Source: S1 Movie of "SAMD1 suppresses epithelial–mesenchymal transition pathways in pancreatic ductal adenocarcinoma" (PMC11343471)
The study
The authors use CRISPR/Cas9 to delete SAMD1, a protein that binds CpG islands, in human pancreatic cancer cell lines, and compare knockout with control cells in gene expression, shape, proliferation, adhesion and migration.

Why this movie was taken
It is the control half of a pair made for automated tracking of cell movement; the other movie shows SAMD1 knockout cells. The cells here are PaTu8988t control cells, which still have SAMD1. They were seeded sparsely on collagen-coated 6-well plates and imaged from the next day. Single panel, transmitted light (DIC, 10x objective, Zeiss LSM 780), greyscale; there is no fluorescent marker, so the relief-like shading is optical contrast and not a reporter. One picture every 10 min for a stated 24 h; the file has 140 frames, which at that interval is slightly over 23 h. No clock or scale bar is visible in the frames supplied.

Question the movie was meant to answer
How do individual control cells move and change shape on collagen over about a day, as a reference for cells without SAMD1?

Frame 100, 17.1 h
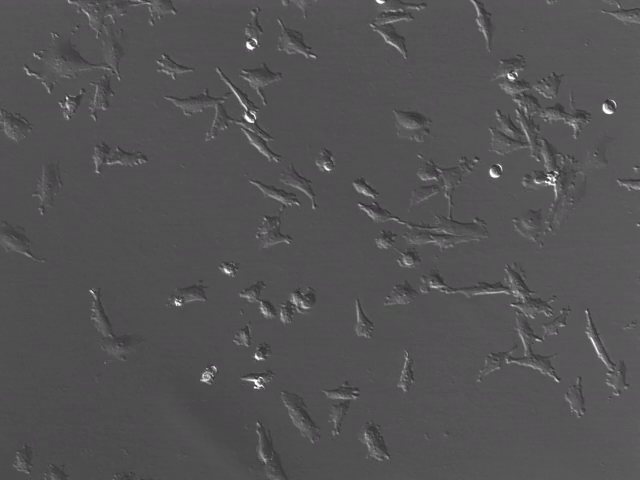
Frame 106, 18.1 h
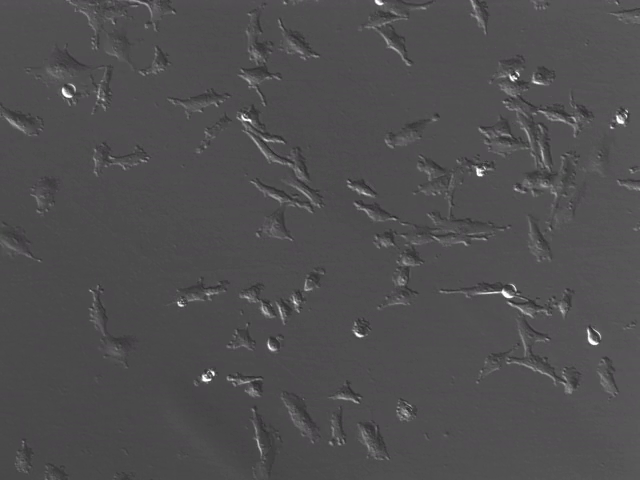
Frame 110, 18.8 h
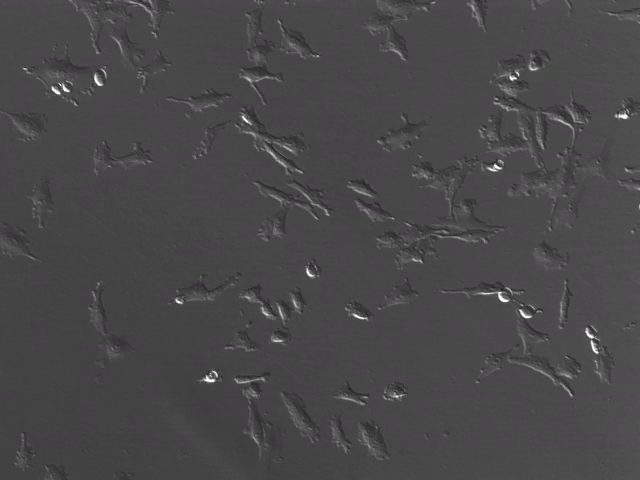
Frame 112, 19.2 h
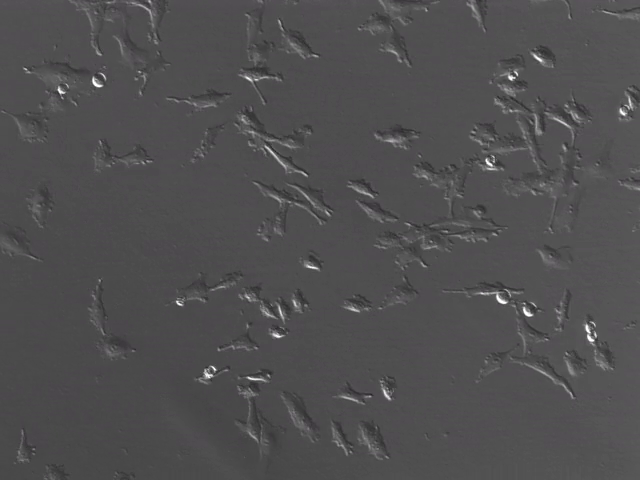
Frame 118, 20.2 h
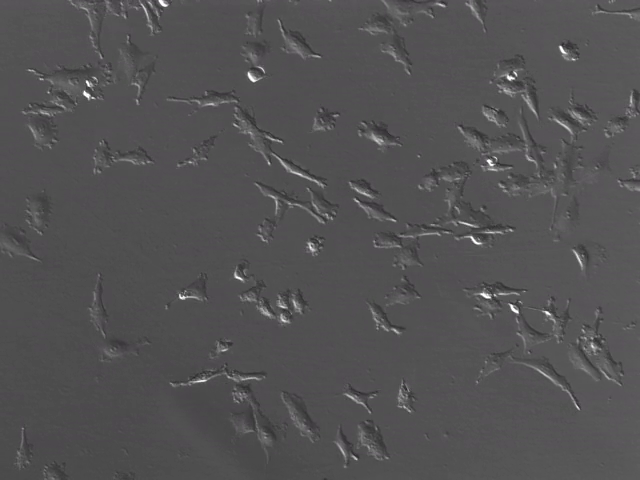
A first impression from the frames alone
A refractile body left at a division persists on a flat, tailed cell for more than 6 h. The spindle that rounded by 16.9 h cleaved by 17.3 h. Flat processes appeared beside it at 18.1 h, yet a single round, refractile body stays at almost the same site in every sampled view to 24.0 h, sitting on or in a flat cell with a tapered tail. The notes treat carried bodies only as things present from the first frame; this one seems to be generated in the movie. Inference: one sister failed to regrip and perches on the other, or was partly engulfed (entosis-like), or a dying remnant was kept. This suggests how the two older carried bodies could have arisen.

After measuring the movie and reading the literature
Newborn cell sits on its sister for hours
After one pancreatic cancer cell divided, one daughter flattened within about an hour while the other stayed round on or against it for at least six and a half hours; shorter versions of this are common after divisions in the same movie, but whether this round daughter was alive, tethered or partly wrapped could not be tested.

What cannot be tested comes first: this label-free movie gives no viability, no depth and no bridge marker, and it ends before the cell's fate is known.

When an adherent cell divides it rounds, loosens its grip, splits, and the daughters flatten. The first reader saw one division leave a round body on a flat cell to the end. That is correct for this one event. The cell cleaves at frame 101 into two similar spheres; one flattens by frames 105-107, the other stays round to frame 140, at least 6.5 h, detected in 38 of 40 frames. So the body is a daughter, not a newcomer.

It moves up to 8 px across and 8 px along a sister whose edge holds to half a pixel, as something resting on or tied to her would. But contact never breaks, so partial wrapping is possible, and its brightness rose, so slow death is possible too.

The arrangement is not rare. In 32 control divisions scored by eye, unblinded, the last sister lost its round outline after a median of 7.5 frames; 8 of 32 took at least 2 h. Clear riders flattened in four of these (11-21 frames) and in a pair already divided at frame 1, which flattened at frame 25. In the knockout movie at least 4 of 19 flagged doublets show a rider, none seen to 6 h. Delays over 6 h are rare: 2 of 32, or 1 of 31 without the case added because it was long, and in that case two separate cells afterwards are not proven. An older body present at frame 1 never flattened at all.

I therefore favour an intact sister that has not regripped, perched or tethered, at about 70%. Eventual recovery is an even bet. A dead or arrested sister (18%) and engulfment (8%) remain open. The mechanism, and the claim that older carried bodies arose this way, are inference.

The paper plots only migration from these movies (S2C) and collagen attachment separately (S2D); its text, Fig 1, S2 Fig and three letters say nothing of this. Mitotic entosis and Rap1-dependent spreading are known (PMC5505699), as are daughters staying joined when adhesion is lacking (PMC5823655). What is left as new is a small count in one cell line. A membrane and midbody marker with z-stacks and a death dye would decide it.

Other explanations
Dying, dead or arrested daughter retained on the sister (about 18%): for it, the long duration, the rise in refractility and an older body that never spread. Against: no granular break-up, which is visible under these optics in KO frames 19-75. Not excluded.
Engulfment / mitotic entosis (about 8%): for it, a daughter can invade her sister in adherent cultures (PMC5505699), and contact is unbroken. Against: the body shifts against a fixed narrow sister and bulges beyond her outline at 118, 123, 139, with no visible vacuole or crescent. A host bulging around the body cannot be excluded in 10x DIC.
Failed cytokinesis or tall centre of one spread cell (about 3%): a separate ring and tailed cell are visible in several frames.
Different cell landing: excluded by frame-by-frame continuity.
Imaging artefact (about 1%): drift and duplicate-frame checks negative.

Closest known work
Nearest, PMC5505699 (passages read), mitosis-driven entosis. Same: in adherent cells imaged by DIC, events start at or just after mitosis and one daughter may enter the other; Rap1 controls post-mitotic spreading. Differs: internalisation is shown there by confocal and SBF-SEM, in 16HBE and other lines; not shown here. PMC5823655 (passages read): daughters deprived of adhesion stay joined for hours and separate by traction after re-plating. Differs: imposed suspension, fibroblasts and others, both daughters affected. PMC10104879 (abstract only): mitotic cells weaken matrix and strengthen cell-cell adhesion. PMC10165398 (abstract only): rounding and respreading. Left as new: only a descriptive count of late-spreading sisters resting on early-spreading ones in PaTu8988t, with one lasting >=6.5 h; seven searches found no such count.

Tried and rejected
Sphere fits jumped between 3 and 8 px and mask extents merged the two cells: no size trace claimed. First offset measurement locked onto a neighbouring cell and was redone. A search for a background gap between body and sister found none, against a freely separate body. My first census (31 divisions, median 7, 7 at >=12) was re-scored on wider strips: 32 divisions, median 7.5, 8 at >=12. It is unblinded, one observer, seeded by an automatic doublet detector that misses some divisions and flags false ones (spindle edges at frames 40 and 44 removed). One division (frame 46) left the view and was omitted; the frame-6 value (26) is uncertain because an older body lies beside it. Control and KO delays were not compared statistically: one movie each, KO scored only for clear riders. The older body's birth precedes the movie, so the idea that it arose this way is unseen.

